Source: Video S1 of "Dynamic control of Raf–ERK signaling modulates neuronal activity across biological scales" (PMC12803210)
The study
The authors built opto-miniRaf, a blue-light-controlled activator of Raf-MEK-ERK signalling small enough for AAV delivery, and test what ERK signalling does in cultured neurons, brain slices and mice.

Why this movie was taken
It is the baseline recording of the control pair, before a 5 min dark incubation; no drug and no blue-light stimulation. Primary rat cortical neurons were transduced at day 5 or 6 in vitro (the paper gives both) with opto-miniRaf and the calcium sensor jRCaMP1a, and imaged live at day 13. Red is jRCaMP1a, which brightens when calcium rises; the EGFP-tagged opto-miniRaf component is not shown. Single panel, widefield epifluorescence, 10× objective. The methods give 4 frames per second; the printed clock runs from 00:00 to 12:27, apparently min:s, which does not clearly match that rate. Scale bar 100 µm.

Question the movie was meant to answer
What spontaneous calcium activity, if any, do these neurons show before any treatment, and how is it distributed across cells and time?

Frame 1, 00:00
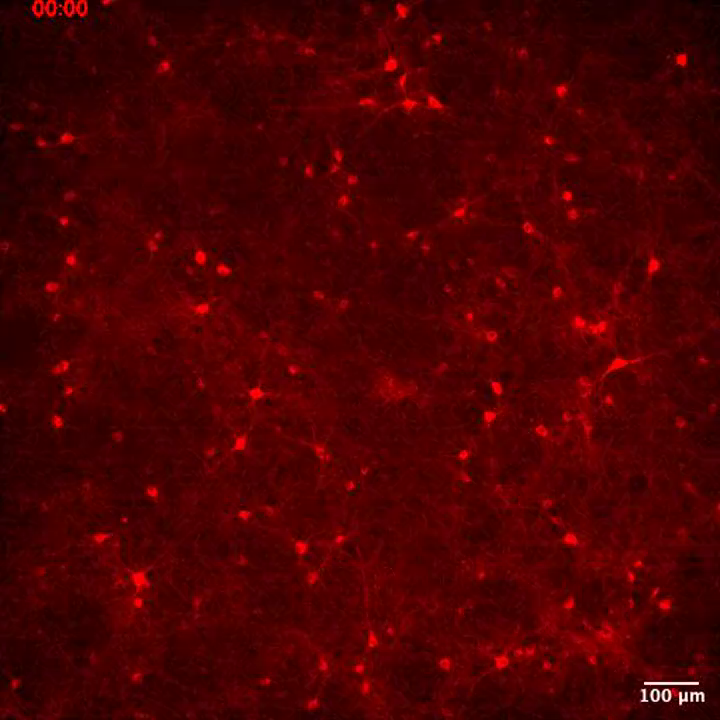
These are cortical neurons from rat, 13 days in culture, old enough in comparable cultures to have formed excitatory and inhibitory synapses. Such networks often fire on their own: glutamatergic excitation spreads through recurrent connections, spikes open voltage-gated calcium channels, NMDA receptors admit more calcium, and pumps and exchangers then clear it over hundreds of milliseconds to seconds. jRCaMP1a reports that calcium and, with its high affinity and slow decay, smooths a burst of spikes into one transient. The cells also carry opto-miniRaf, but with no blue light given, ERK should be near its natural level, so this recording asks what the network does when left alone.

Roughly a hundred sensor-expressing cell bodies are scattered across more than a millimetre, some in small clusters. Several extend tapering dendrites, and a diffuse mesh of neurites, partly out of focus, fills the space between them, so the culture has the wiring that shared activity would need. A few somata appear as rings, probably because the sensor is kept out of the nucleus. Brightness differs widely between cells, but one frame cannot separate high calcium from high sensor expression or focus. Whether any neuron is firing, alone or together, must come from changes over time.

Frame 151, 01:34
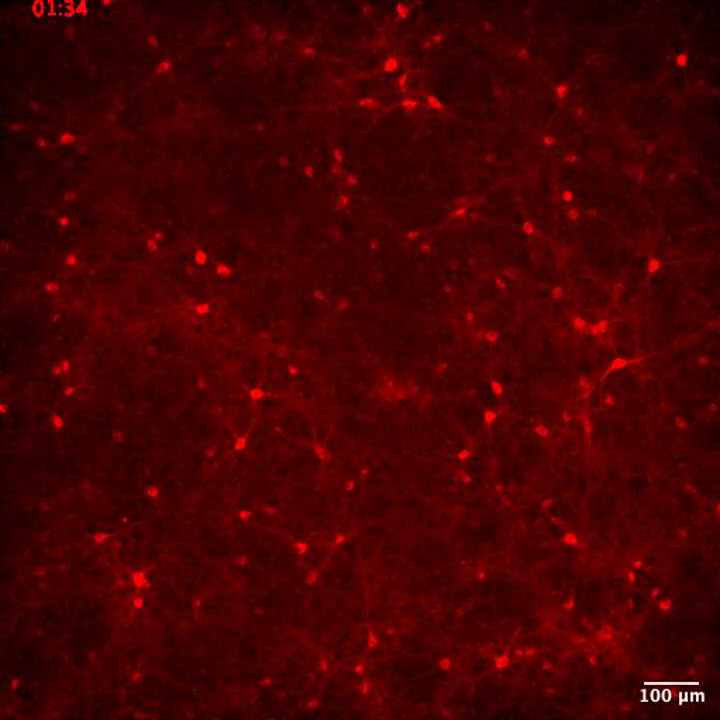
The neurons sit mostly near resting calcium, broken by one weak shared rise and one event confined to a single cell. At 00:59 and again at 01:01, jRCaMP1a signal rises by about 5% in a typical cell body, and by more than 10% in about 30 of some 170 cell-body sites that can be followed. The lower-right cells, the long upward process near the lower edge and the linked pair left of centre stand out. So uneven a rise, gone within a second or two, fits recurrent glutamatergic excitation briefly recruiting part of the network. A fainter brightening at 00:20 is more even and could be illumination.

At 01:17 the straight process below one of a close pair of somata, probably a dendrite, brightens while its surroundings do not follow, then fades at once. Calcium entry within that one neuron, through voltage-gated channels or synaptic NMDA receptors, would fit. The overall signal drifts down by a few percent, which is probably sensor bleaching, since it affects the whole field. The steadily bright somata say little about firing, because several are close to the display's ceiling.

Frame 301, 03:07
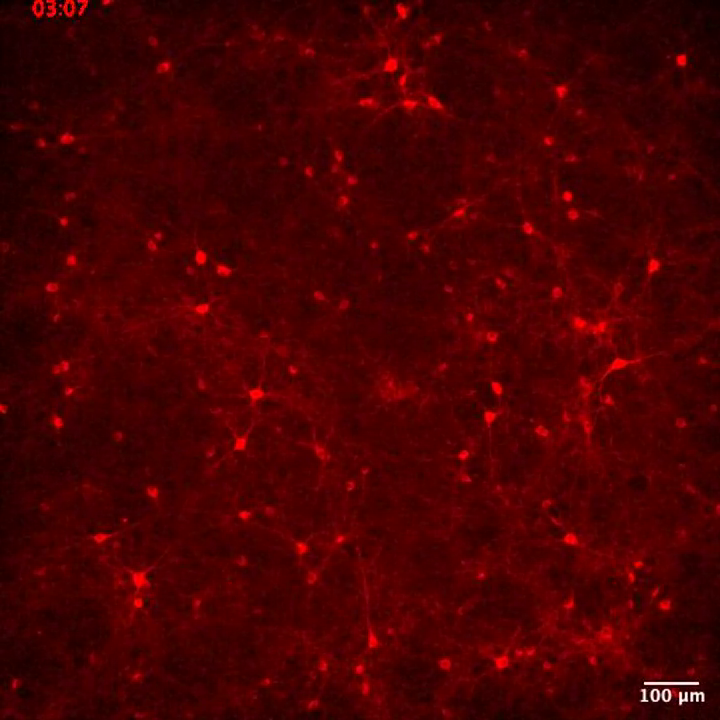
The neurons fire together in brief network bursts. At 02:02 jRCaMP1a signal rises at once in cells hundreds of micrometres apart: about 77 of some 170 cell-body sites gain more than 10%, along with the right-hand cluster, the lower-right mesh and the long process near the lower edge. Smaller shared rises follow at 02:11 and 02:29, each gone by about a second later. Glutamatergic excitation spreading through recurrent synapses would recruit cells this widely, and pumps and exchangers would then clear the calcium. Lamp flicker would scale all cells in proportion to their brightness, but here some rise by over 20% and equally bright ones hardly at all.

Single cells are active too. From 01:36 to 01:40 the dendrite below the close pair stays about 10% above its surroundings while the mesh is quiet, so that neuron probably fires, or receives input, for several seconds by itself. At 01:56 a faint soma above the large lower-left neuron brightens by about 40% and fades within seconds. The slight sharpening at 03:06 to 03:07 is nearly uniform, so it is weaker evidence.

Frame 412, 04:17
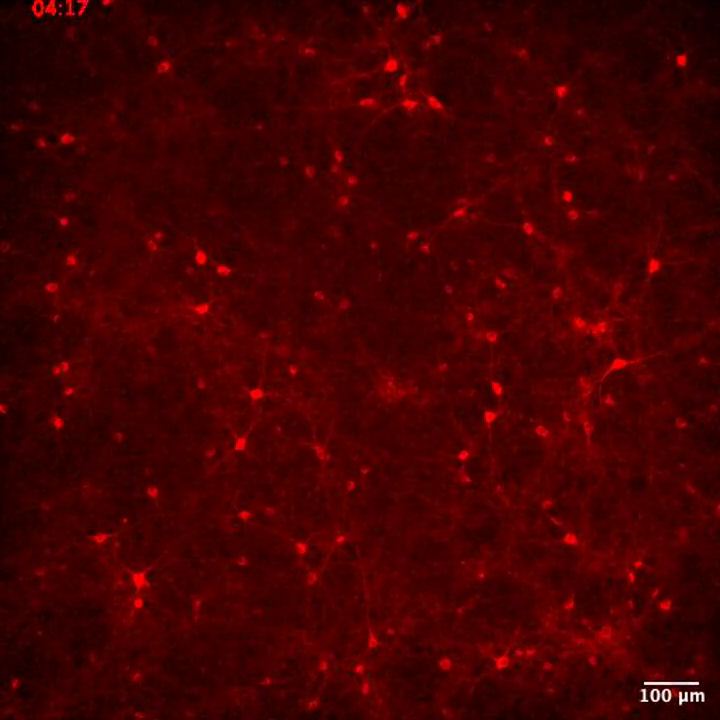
The neurons burst together repeatedly. Brief shared rises in jRCaMP1a signal come at 03:22, 03:31, 03:39, 03:57 and 04:02, each lifting a typical unsaturated cell body by about 5 to 7% and some 30 to 45 of about 170 sites by more than 10%. The same cells tend to respond each time, and between events the network returns to rest within a second or two. Recurrent glutamatergic input, opening NMDA receptors and voltage-gated channels in many cells at once, would give this on-and-off pattern; inhibition and depletion of releasable transmitter probably help to end each burst.

The bursts are uneven in size and spacing, from a few seconds to about twenty, so no steady pacemaker is evident. The brightest somata hardly change, most likely because the display clips them, while many dimmer somata do rise with the neurites. The recurring cell pattern is hard to explain by illumination or focus alone, although a small field-wide change of lamp or out-of-focus light may add to it. No cell visibly leads.

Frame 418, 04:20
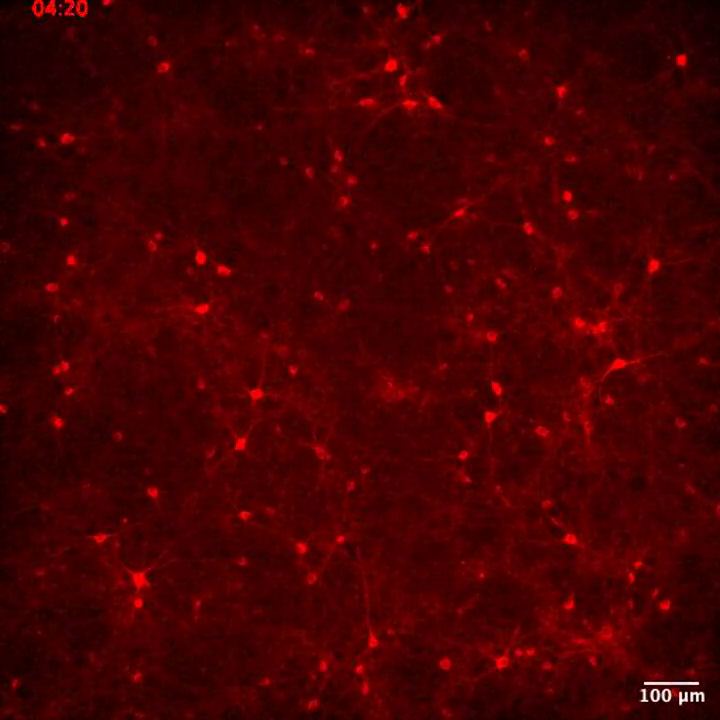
The neurons fire a strong network burst. Between 04:17 and 04:19 jRCaMP1a signal rises in the same step across the field: about 103 of some 170 cell-body sites gain more than 10%, a typical unsaturated one about 13%, and the long upward process near the lower edge about 30% against 13% beside it. The linked pair's dendrites, the large lower-left neuron, the right-hand cluster and the mesh join in. By 04:20 nearly all of it has gone, with only a few percent left in the process.

This fits recurrent glutamatergic excitation recruiting distant cells almost together, followed by calcium clearance. Cultured cortical networks in other work burst for about half a second at a time (PMC6742722), and jRCaMP1a releases calcium with a slow rate of about 1.6 per second at 37 °C (PMC6422079), so a fall over about one clock second is possible for a short burst. Lamp flicker would not lift one process far above its surroundings, and a focus shift should dim some cells, yet none falls noticeably. No cell visibly leads, since the rise lies between successive samples.

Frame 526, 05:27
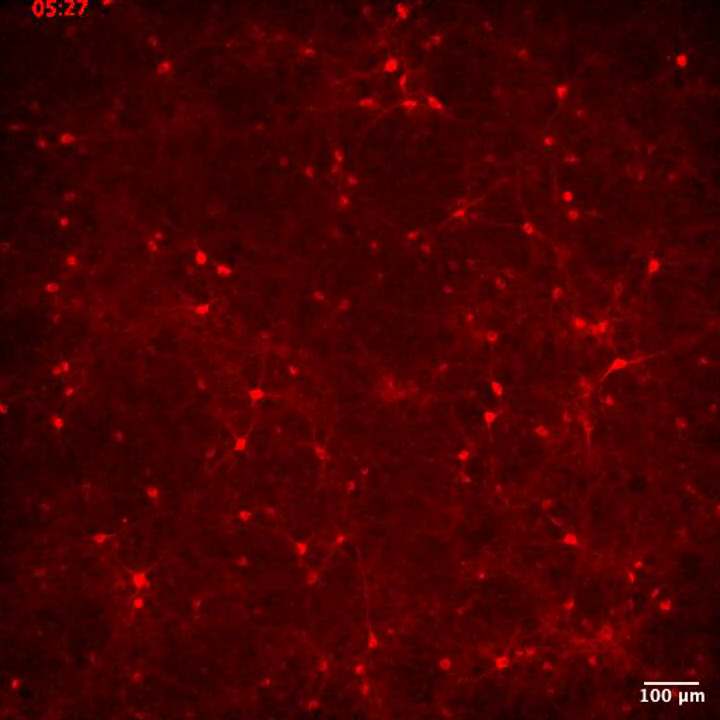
The neurons rest for most of this minute but burst together again at 05:14, almost as strongly as at 04:19. jRCaMP1a signal rises by about 11% in a typical unsaturated cell body and by more than 10% in about 86 of some 170 sites. The long process near the lower edge rises by about 26%, and the right-hand cluster, lower-right mesh and linked pair follow. By 05:15 the signal is back near rest. A second recruitment of the same cells across hundreds of micrometres supports shared synaptic excitation, most likely glutamatergic, rather than chance coincidence of independent spikes.

Three seconds later, at 05:17, the faint soma above the large lower-left neuron rises by about a third without the mesh, then decays over the next few seconds. It fired by itself at 01:56 as well, so it probably spikes on its own between bursts. A weaker shared brightening near 04:34 is closer to uniform and is doubtful. Between events the signal returns to the same level apart from slow bleaching, so calcium is cleared fully and does not accumulate.

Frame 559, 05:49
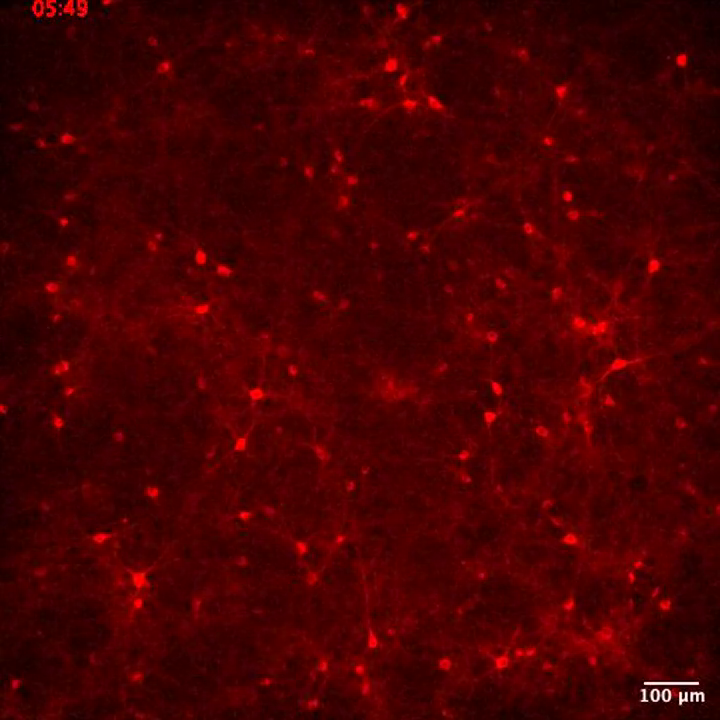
The neurons produce two modest shared bursts. At 05:30 and again at 05:49, jRCaMP1a signal rises by about 5% in a typical unsaturated cell body and by more than 10% in just over 30 of some 170 sites. The right-hand cluster, the lower right, the linked pair left of centre and the long process near the lower edge take part both times, and a soma beside the large lower-left neuron gains about 24%. Recurrent glutamatergic input opening NMDA receptors and voltage-gated channels would recruit this partial set of cells; a smaller total than at 05:14 suggests that bursts vary in how far they spread.

Not every cell follows. The branched neuron right of the upper centre loses definition from about 05:39 and does not rise at 05:49. It may simply have missed the burst, as other cells do, or a small local blur may have hidden a weak response. The 05:30 rise is gone about a second later, as expected if the burst is short and calcium is cleared quickly.

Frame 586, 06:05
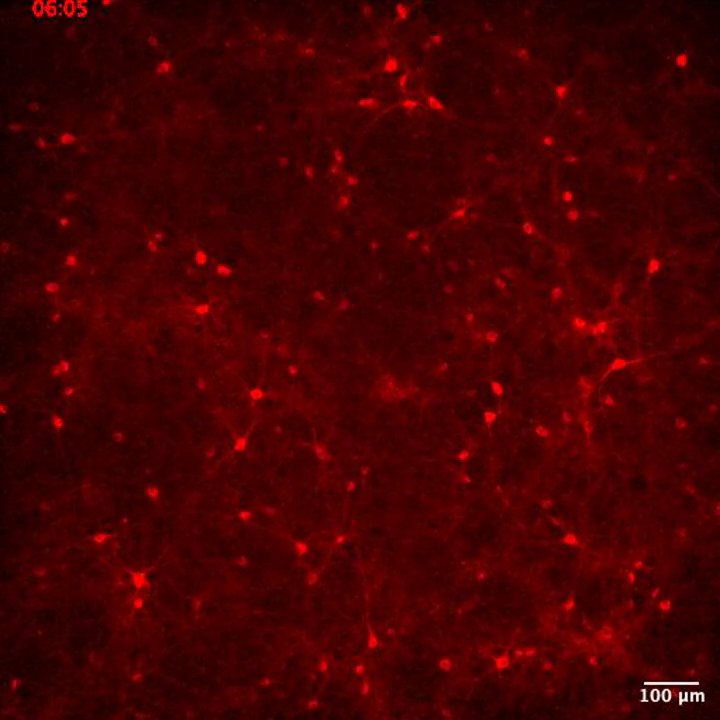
The neurons end one modest burst and then fire a stronger one. By 05:50 the 05:49 rise has already gone, consistent with input stopping and pumps and exchangers clearing calcium. A small partial rebound at 05:57 involves only some of the same cells. At 06:04 the network bursts again: about 70 of some 170 cell-body sites gain more than 10% in jRCaMP1a signal, a typical unsaturated one about 10%, and the long process near the lower edge about 25% against 10% beside it. The right-hand cluster, lower-right mesh and linked pair rise with it, and by 06:05 most of this has faded.

The recurring membership of these bursts suggests a fixed recurrent circuit that is recruited to varying degrees, with the strongly responding cells perhaps receiving denser input or firing more spikes. Somata respond as well as neurites: the cell beside the large lower-left neuron rises by about a quarter. The branched neuron right of the upper centre also brightens in the 06:04 burst, by about 10%, although it did not at 05:49, so participation changes from burst to burst.

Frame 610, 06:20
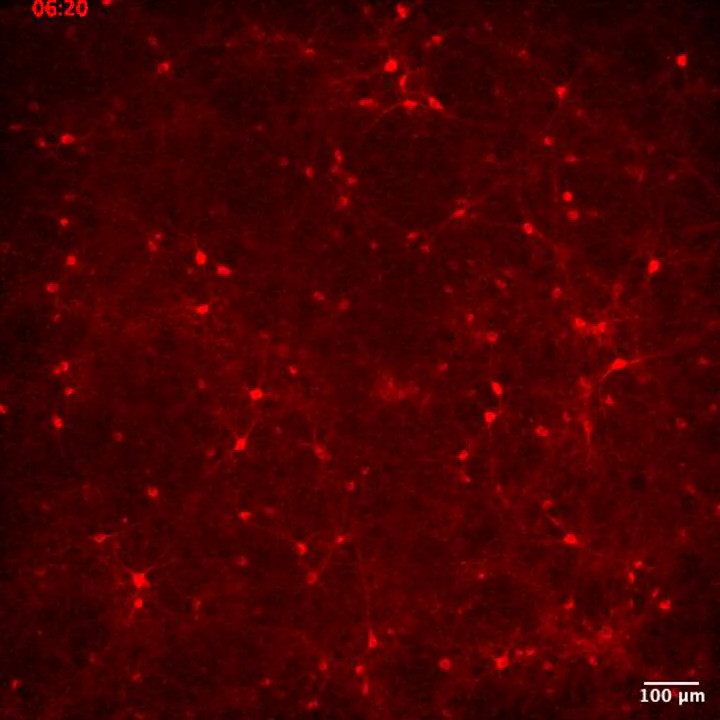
The neurons stay quiet, with no shared calcium rise standing out across these fifteen seconds. The long process near the lower edge, the dendrites of the linked pair left of centre and the mesh around the lower-right cells vary only slightly, and most somata hold a steady jRCaMP1a signal. The network therefore rests between bursts rather than firing continuously. After a burst such as the one at 06:04, depleted transmitter and slow afterhyperpolarising currents could hold it back for some seconds, and inhibition could keep scattered spikes from recruiting the population, but the movie cannot distinguish these.

Earlier bursts were over within about a second, so one falling between widely spaced samples would leave little trace; the quiet here holds even in samples about one clock second apart. By 06:20 the right-hand neurons' dendrites look slightly crisper while a few somata look smaller. A slight focus change explains that better than opposite calcium changes within the same network. Single spikes could still be too small to see.

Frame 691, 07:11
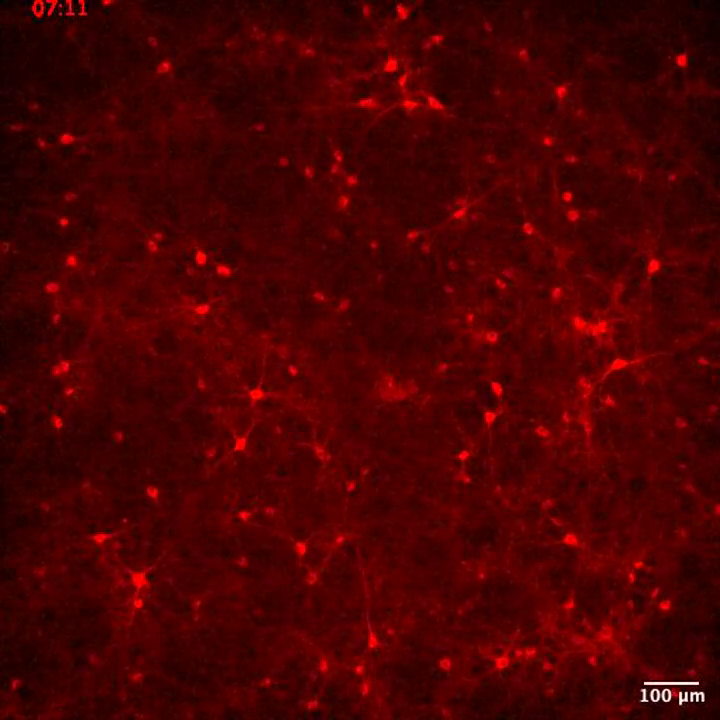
The neurons first activate as a small group and then burst as a network. From about 06:42 jRCaMP1a signal climbs in the cell with the long process near the lower edge and in two somata just below it, peaking at 06:45: the process gains about 20% and the somata about 37 to 47%. The dendrite below the close pair flashes at the peak. The field as a whole changes by only about 2%, so this is not a lamp or focus change but local activity, and the somata decay over several seconds as calcium is cleared. Excitation has spread among a few cells, some neighbouring and some distant, without igniting the rest.

Modest shared rises follow, weakly at 06:59 and more clearly at 07:06. At 07:11 a strong burst lifts about 109 of some 170 cell-body sites by more than 10%, a typical unsaturated one by about 13%. The long process takes part less than at 06:45, so the sets of most active cells differ. Somata as well as neurites rise, which argues for real spiking in many cells. No cell visibly leads the burst.

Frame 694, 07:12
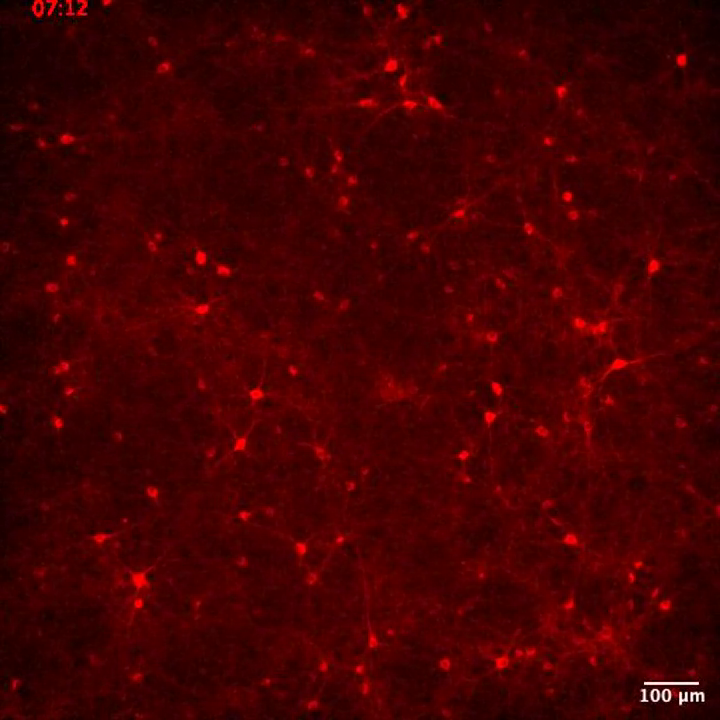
The neurons' burst is already over, about one clock second after 07:11. jRCaMP1a signal falls together in the neurite mesh, the linked pair's dendrites, the branched neuron right of the upper centre and the many somata that had risen, leaving roughly a tenth of the rise or less. The long process near the lower edge keeps about 3%, and one strongly responding soma just below it still holds half of its rise.

A brief burst ending, followed by calcium extrusion, would produce a shared fall like this. In other work the sensor's slow release rate is about 1.6 per second at 37 °C (PMC6422079), and its signal in mouse cortex halves about 0.64 s after a stimulus ends (PMC4846379), so a near-complete fall over one clock second needs calcium itself to drop almost at once. If the true rate is 4 frames per second, the fall would be too quick for the sensor, and a small illumination change might then contribute. The slower soma probably fired longer, so its calcium took longer to clear.

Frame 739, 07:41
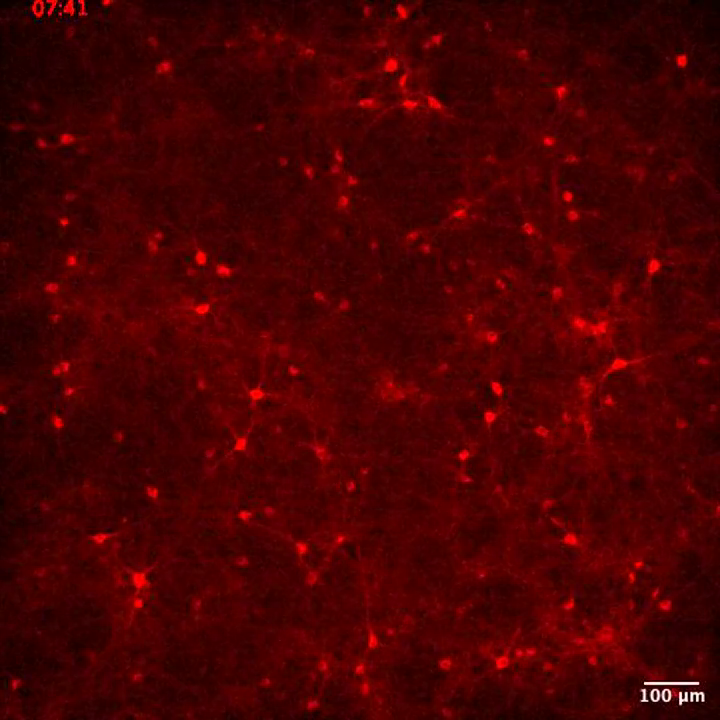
The neurons burst weakly at 07:20 and 07:36, then more strongly at 07:41. jRCaMP1a signal at 07:41 rises by more than 10% in about 56 of some 170 cell-body sites and by about 8% in a typical unsaturated one. A soma beside the large lower-left neuron gains about 26%, the linked pair about 10% and the right-hand cluster about 11%. The long process near the lower edge adds only about 10%, little more than the mesh beside it, whereas at 07:36 it rose twice as far as the mesh although the burst was smaller. Different bursts therefore engage the same circuit with different weights, as expected when recurrent excitation starts in different places or finds cells in different states of recovery.

The 07:41 rise is more even than the strongest bursts, so a slight change in illumination or out-of-focus light may add to it. The uneven soma responses still favour synaptic recruitment. Between these events most cells return to rest, with extrusion balancing the small influx from scattered spikes.

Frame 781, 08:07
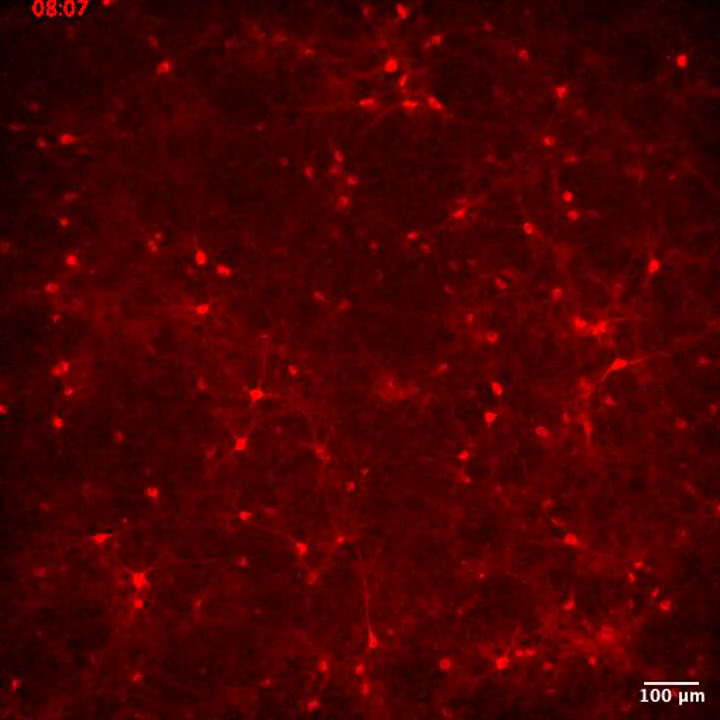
The neurons rest for most of this interval after a weak shared rise at 07:46, then burst again at 08:07. At 08:07 jRCaMP1a signal rises by more than 10% in about 56 of some 170 cell-body sites. The soma beside the large lower-left neuron gains about 30%, the long process near the lower edge about 15% against 6% beside it, and the linked pair and the right-hand cluster about 12% each. Synaptic drive reaching these separated cells together would fit, with calcium entering through NMDA receptors and voltage-gated channels.

The darker background between cells rises by only about 2%, so the burst is not a uniform brightening of the field, and no large group of cells dims as a focus shift would require. Some cells, including the soft ring-like one right of the linked pair, hardly join in. The spacing of about 20 s from the rise at 07:46 lies within the irregular range seen so far, so there is still no fixed rhythm.

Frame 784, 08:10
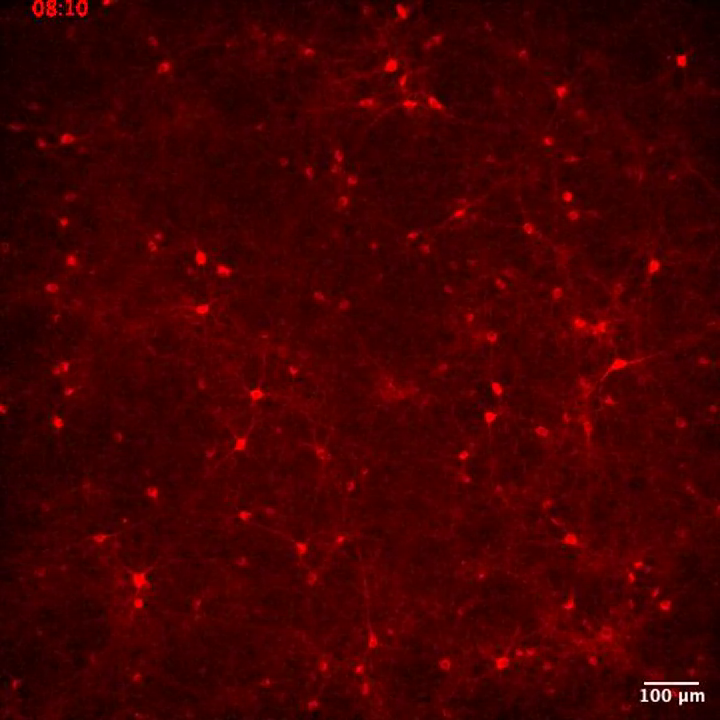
The neurons' 08:07 burst is already over. jRCaMP1a signal falls together in the neurite mesh, the lower-right cluster, the linked pair's dendrites, the long process near the lower edge and dimmer somata such as the upper branched neuron. The drop is complete by 08:09, with little further change by 08:10. Recurrent excitation stopping, followed by calcium extrusion and release from the sensor, would produce this course, which repeats that of the stronger bursts at 04:19 and 07:11. The long process weakens but stays visible, and the brightest somata hold steady because they are near the display's ceiling.

Such a prompt return says that each burst admits little calcium or that the cells clear it efficiently, and that the network does not go on firing after the peak. Inhibition, depletion of transmitter or potassium currents activated by calcium could each end it; nothing in the signal separates them. No cell visibly leads the decline.

